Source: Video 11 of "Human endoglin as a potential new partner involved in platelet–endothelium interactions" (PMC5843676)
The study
The authors test whether endoglin, a membrane glycoprotein made by endothelial cells but not by platelets, has a role in platelet adhesion. They use coated surfaces, cultured cells, patient platelets and mice.

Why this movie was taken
It belongs to a set of four (Videos 9-12) comparing human aortic endothelial cells (HAEC) that were untreated, treated with endoglin siRNA, or silenced and then given an endoglin expression vector, with the chemokine CXCL12 as indicated. The text available does not say which condition Video 11 shows; its place in the set suggests a silenced or rescued sample, but this is unsure. Washed human platelets are labelled with calcein (green); the HAEC layer lining the flow chamber is not labelled. Platelets settled for 10 min without flow, then flow at 2 dynes/cm2 was applied. Single panel, fluorescence microscopy, probably 10x; no scale bar. The printed clock runs from 0:00:00 to 0:02:04 (h:mm:ss), 86 frames, about 1.5 s apart.

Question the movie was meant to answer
What do the platelets on this endothelial layer do when exposed to flow, and how many stay attached?

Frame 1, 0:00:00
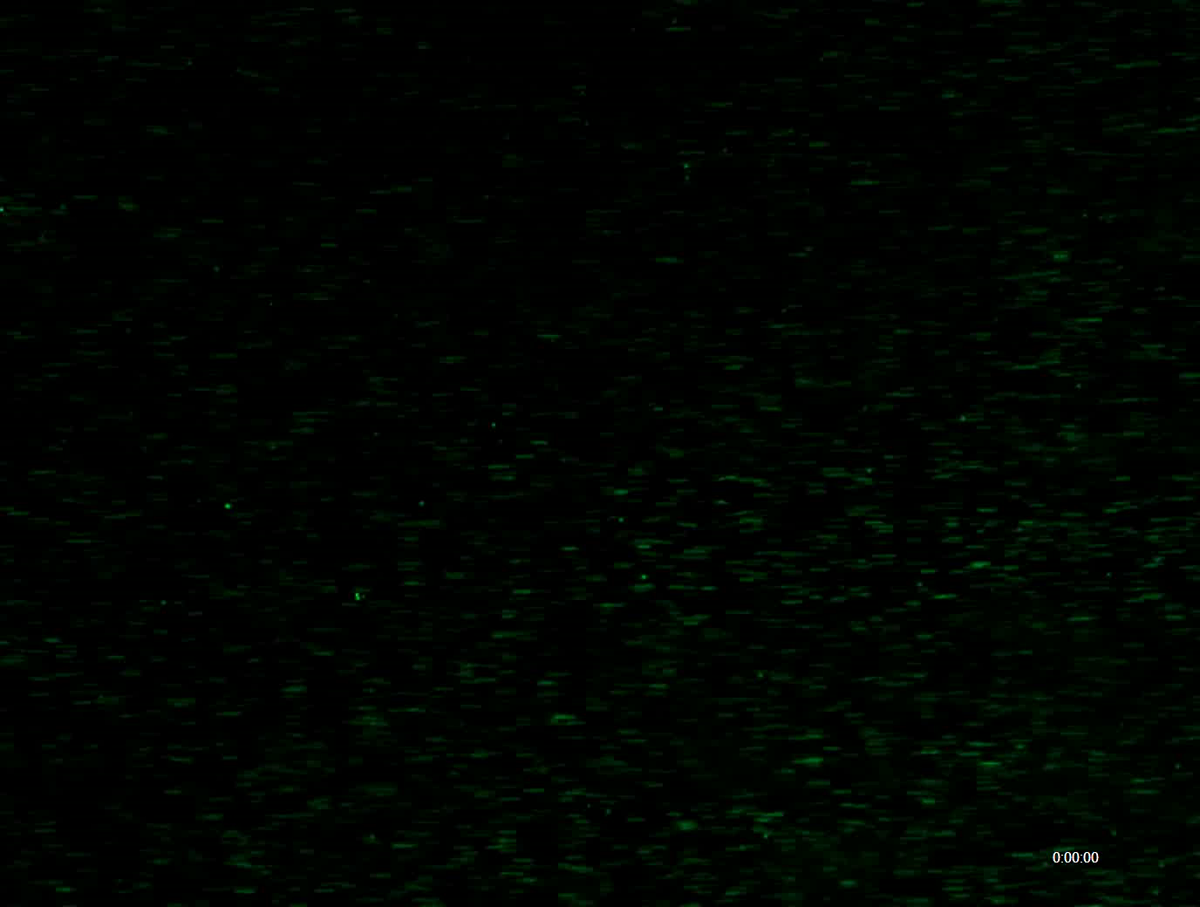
Human platelets, small anucleate cells made visible by calcein held in their cytoplasm, are being carried over an unlabelled layer of aortic endothelial cells. Healthy endothelium normally keeps platelets off: its glycocalyx shields adhesion receptors, while nitric oxide, prostacyclin and surface CD39 keep platelets quiet. When either partner is activated, platelet GPIb can catch von Willebrand factor, and integrins such as αIIbβ3 can form firmer bonds with endothelial ligands. Human endoglin carries an RGD motif that can bind platelet αIIbβ3 and α5β1 [PMC6363663], and CXCL12 can activate platelet integrins through CXCR4. The experiment therefore asks whether bonds formed during 10 minutes of settling can resist drag at 2 dynes/cm2, a low, vein-like shear. This sample's endoglin status is not known.

Flow already appears to be acting at clock zero. Most platelets smear into short, parallel streaks because they travel during the exposure, so they are not firmly held. They are probably moving close to the endothelium, although one frame cannot separate free drift from rolling or from platelets just torn loose. A few bright compact points and a few dozen fainter ones lie among the streaks and are candidates for arrested platelets or small clumps; they must stay in place in later frames to count as adherent.

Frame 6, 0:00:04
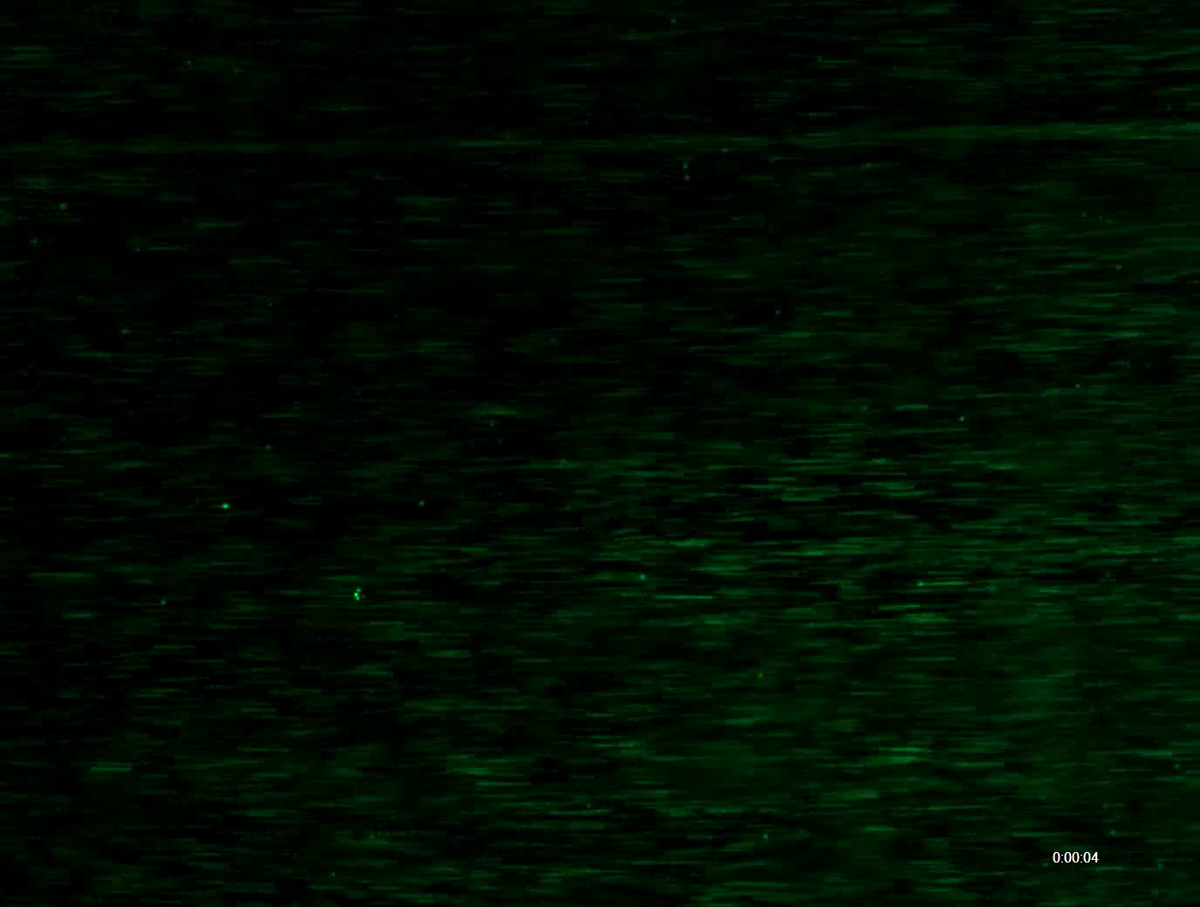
Flow is still building, and it is sorting a held population of some three to four dozen platelets from a far larger mobile one. The travelling platelets' streaks roughly double in length over these four seconds while the fixed points do not clearly brighten, so the cells are probably moving faster rather than being exposed for longer. Clock zero therefore probably caught the ramp-up of flow, not its full strength. Calcein haze also thickens, densest on one side of the field, as more platelets pass through, many probably above the focal plane. A diffuse band spanning the whole field is broader than the single-platelet streaks, so it is more likely a thread of denser suspension than one fast cell.

The held platelets keep their places throughout, including a small cluster and its bright single neighbour, so the earlier candidates now count as attached, at least for seconds. Most are faint and carry about as much calcein in total as one travelling streak, which fits single platelets; the bright neighbour and the cluster carry several times more and are probably small clumps. Their bonds, perhaps integrin-based, withstand the rising drag. Most platelets show no sign of arrest, and a few faint points are no longer distinct, either released or hidden by haze.

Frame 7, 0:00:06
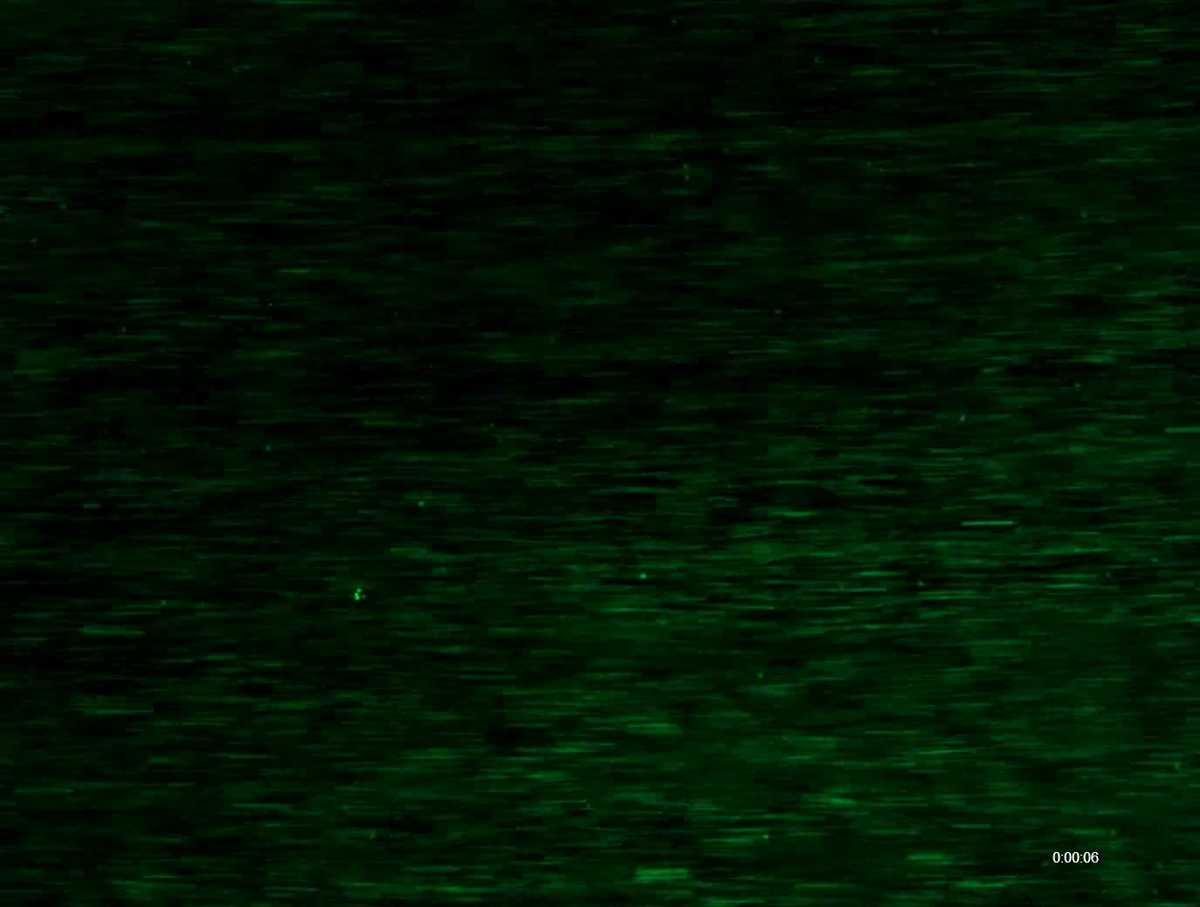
Rising drag has now probably broken one of the platelet attachments: the bright single platelet (or tiny clump) near the cluster, counted as attached at 0:00:04, is gone from its place. It was among the brightest points and the haze there is thin, so masking is unlikely. Its hold was therefore transient, as when a few bonds fail together before integrins can reinforce them. No single streak can be identified as this platelet leaving.

The cluster stays put, as do most of the scattered faint platelets, including several beneath the densest traffic. Attachment strength thus differs from platelet to platelet. The cluster may share load over more bonds, or its members may be more activated, but calcein reports neither.

Travelling platelets still dominate, with streaks slightly longer and more overlapping, so flow may still be approaching its plateau. The broad band across the field lies along the same path as at 0:00:04, which fits a persistent thread of denser suspension and not one fast platelet. No new arrest is convincing, and calcein haze makes faint adherent platelets easy to undercount.

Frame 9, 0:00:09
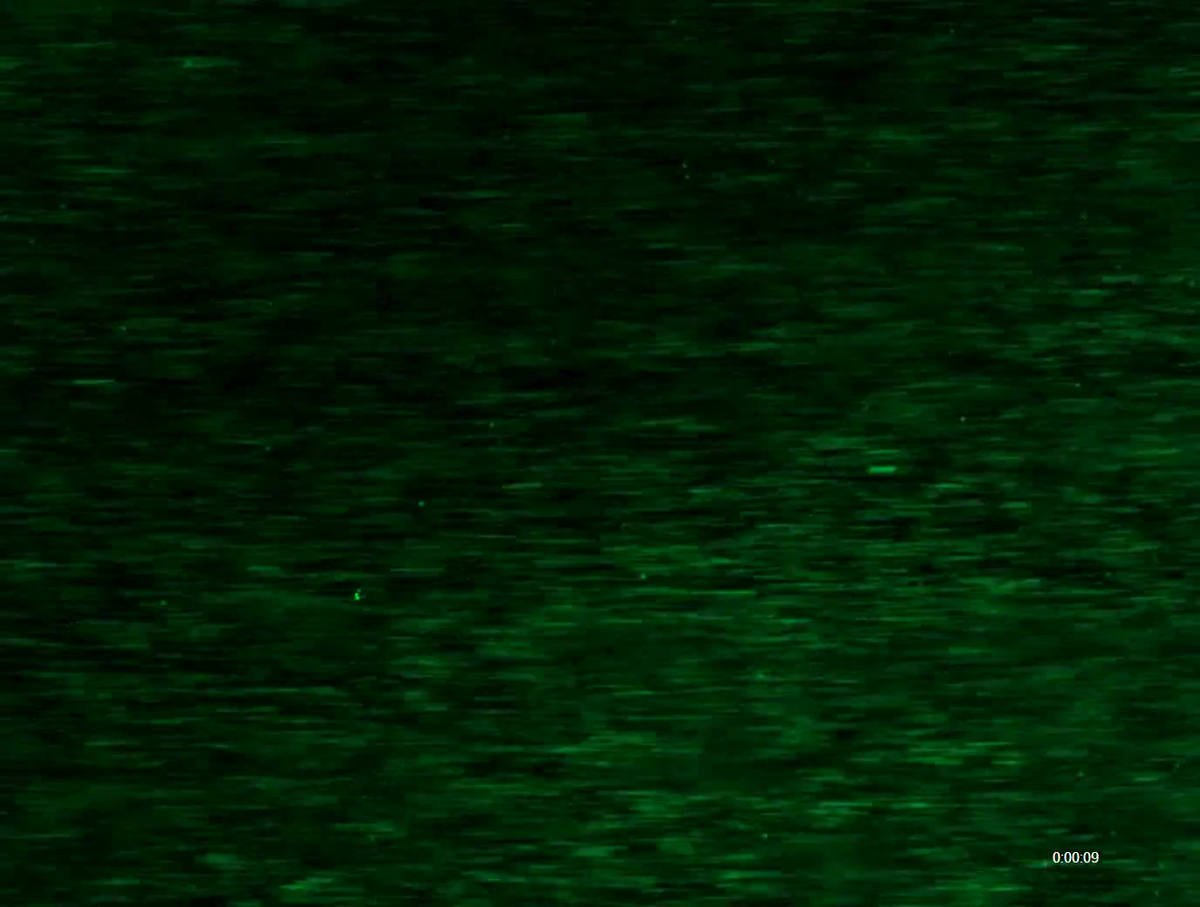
The attached platelets now mostly hold against flow, while the rest are still swept over the endothelium. The small cluster and most of the scattered single platelets, including the one inside the densest traffic, keep their positions over these three seconds, so their bonds outlast the pull that probably freed the bright neighbour. That fits an early sorting in which the weakest contacts fail first, though so short an interval cannot show that the survivors are firmly bound.

Travelling platelets leave streaks no clearly longer than before, so flow near the endothelium may be approaching its plateau. Calcein haze thickens again, probably because more platelets are suspended above the focal plane, and the few faint points no longer distinct may be masked rather than released. One bright, short streak suggests a slower clump or platelet passing near the wall, but it is still moving. No passing platelet has convincingly arrested, so the held cells are those already attached when these observations began.

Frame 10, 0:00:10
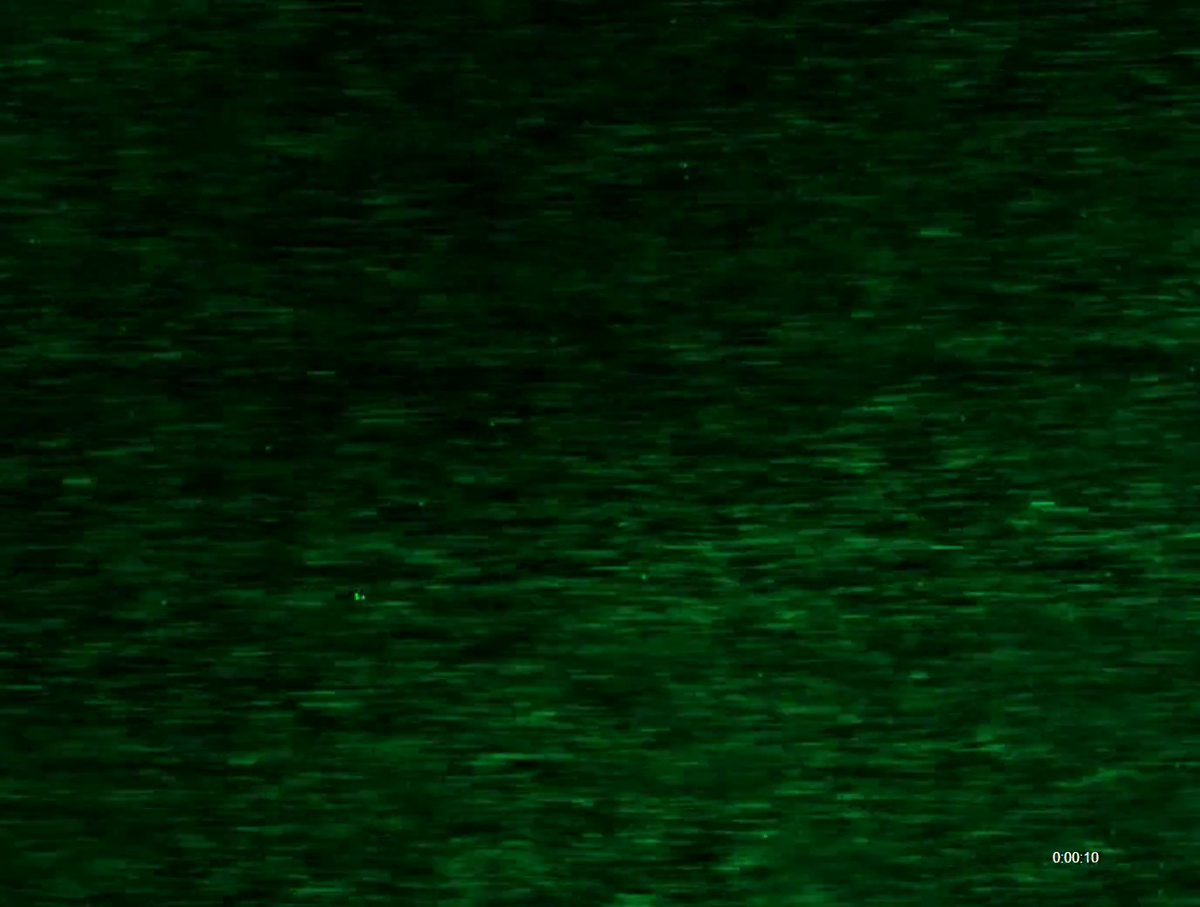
The balance between held and travelling platelets barely changes over this second or so. The small cluster and most of the scattered single platelets keep their places on the endothelium, so their bonds still carry the drag. The cluster's outline differs slightly, perhaps because one member pivoted on its bonds, but a change this small could also be image noise.

The bright, slow platelet or clump seen at 0:00:09 has left its position without arresting, which supports reading it as passing near the wall. Streaks keep a similar length, consistent with flow near its plateau. One faint platelet in the dense traffic is now distinct where a blurred spot lay before, so it was more likely unmasked as the haze shifted than newly caught. A few other held platelets look dimmer but remain in place, so no release or new capture is convincing.

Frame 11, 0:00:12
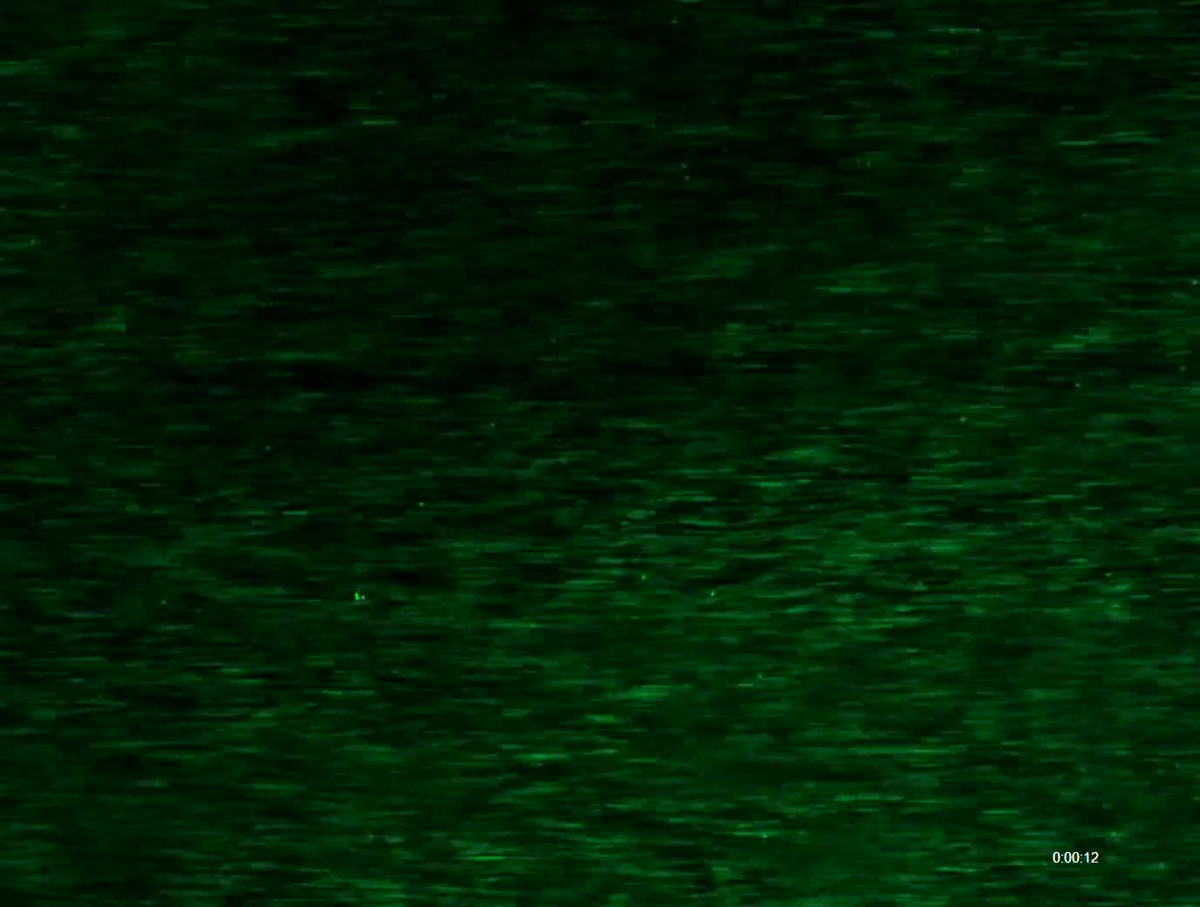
Passing platelets may just have been caught by the endothelium, the first candidates for capture under flow. A compact, fairly bright point now sits a short distance from the held platelet in the dense traffic, where only streaks and haze lay at 0:00:10. It is sharp rather than smeared, so this platelet was nearly stationary during the exposure. A second compact platelet, at the edge of the field, was already there at 0:00:10 and has shifted only about a platelet width or two along the flow axis. GPIb binding von Willebrand factor can slow platelets this way before integrins firm up the hold, but the movie labels neither, and at this low shear integrins might act directly. Too few frames exist yet to separate arrest from a brief pause, or from a held platelet unmasked by shifting haze, so both must reappear to count.

The cluster and most scattered single platelets remain attached, with no convincing release. Travelling platelets still dominate with similar streak lengths, so flow looks steady and capture, if real, is rare.

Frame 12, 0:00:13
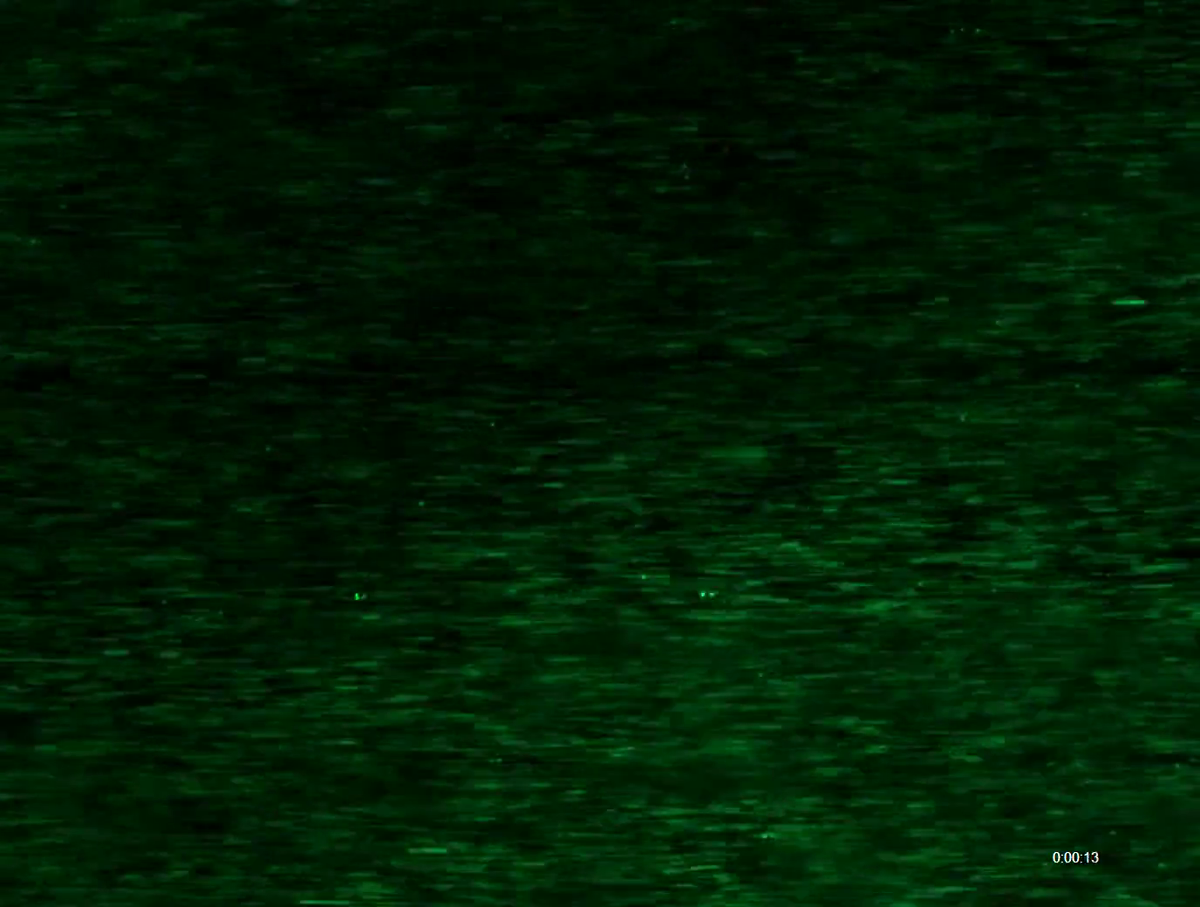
The endothelium has kept the platelet that appeared at 0:00:12 for about another second and a half, which strengthens the case for capture under flow. That compact point is still in place, and a second one now sits right beside it, lined up along the flow.

The newcomer may be another platelet snagged at the same spot. A held platelet can catch others, for example through fibrinogen bridging αIIbβ3, or this patch of endothelium may be unusually sticky; no label here separates these. The pair could also be a small clump pulled apart by drag, or one platelet moving in steps and recorded twice, so the second point must persist before it counts.

The original cluster, the held platelet near the new pair and most scattered singles stay attached, though some are dimmer. A bright, short streak elsewhere is probably a slower platelet or clump still in motion. Streaking platelets still vastly outnumber held ones.

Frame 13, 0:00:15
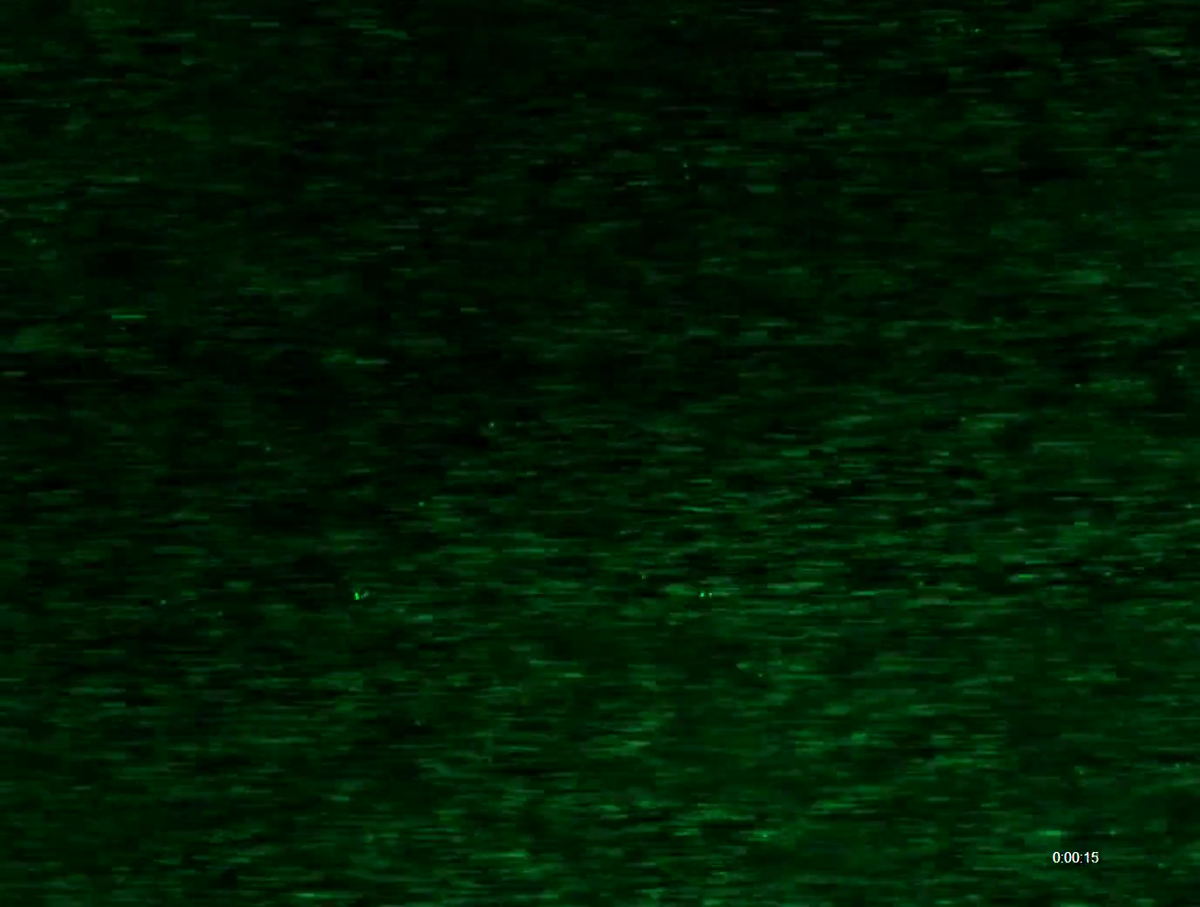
The endothelium now holds two platelets, or tiny platelet groups, at the new site, since both points of the pair keep their places and spacing for another second and a half. This persistence makes one platelet stepping along and being recorded twice unlikely. The second point, slightly smeared at 0:00:13, is now more compact, as if that platelet was still creeping or swinging on its first bonds and has since been steadied by more of them, though noise or a passing streak could give the same look. Capture of a second platelet and the splitting of a small clump both remain possible, and so does a sticky endothelial patch.

The bright, short streak seen at 0:00:13 has gone, so that platelet or clump was only passing. The original cluster and most scattered singles hold, with the one near the pair dimmer but present, so no release is convincing. Streak lengths are similar, which suggests steady flow in which capture remains rare.

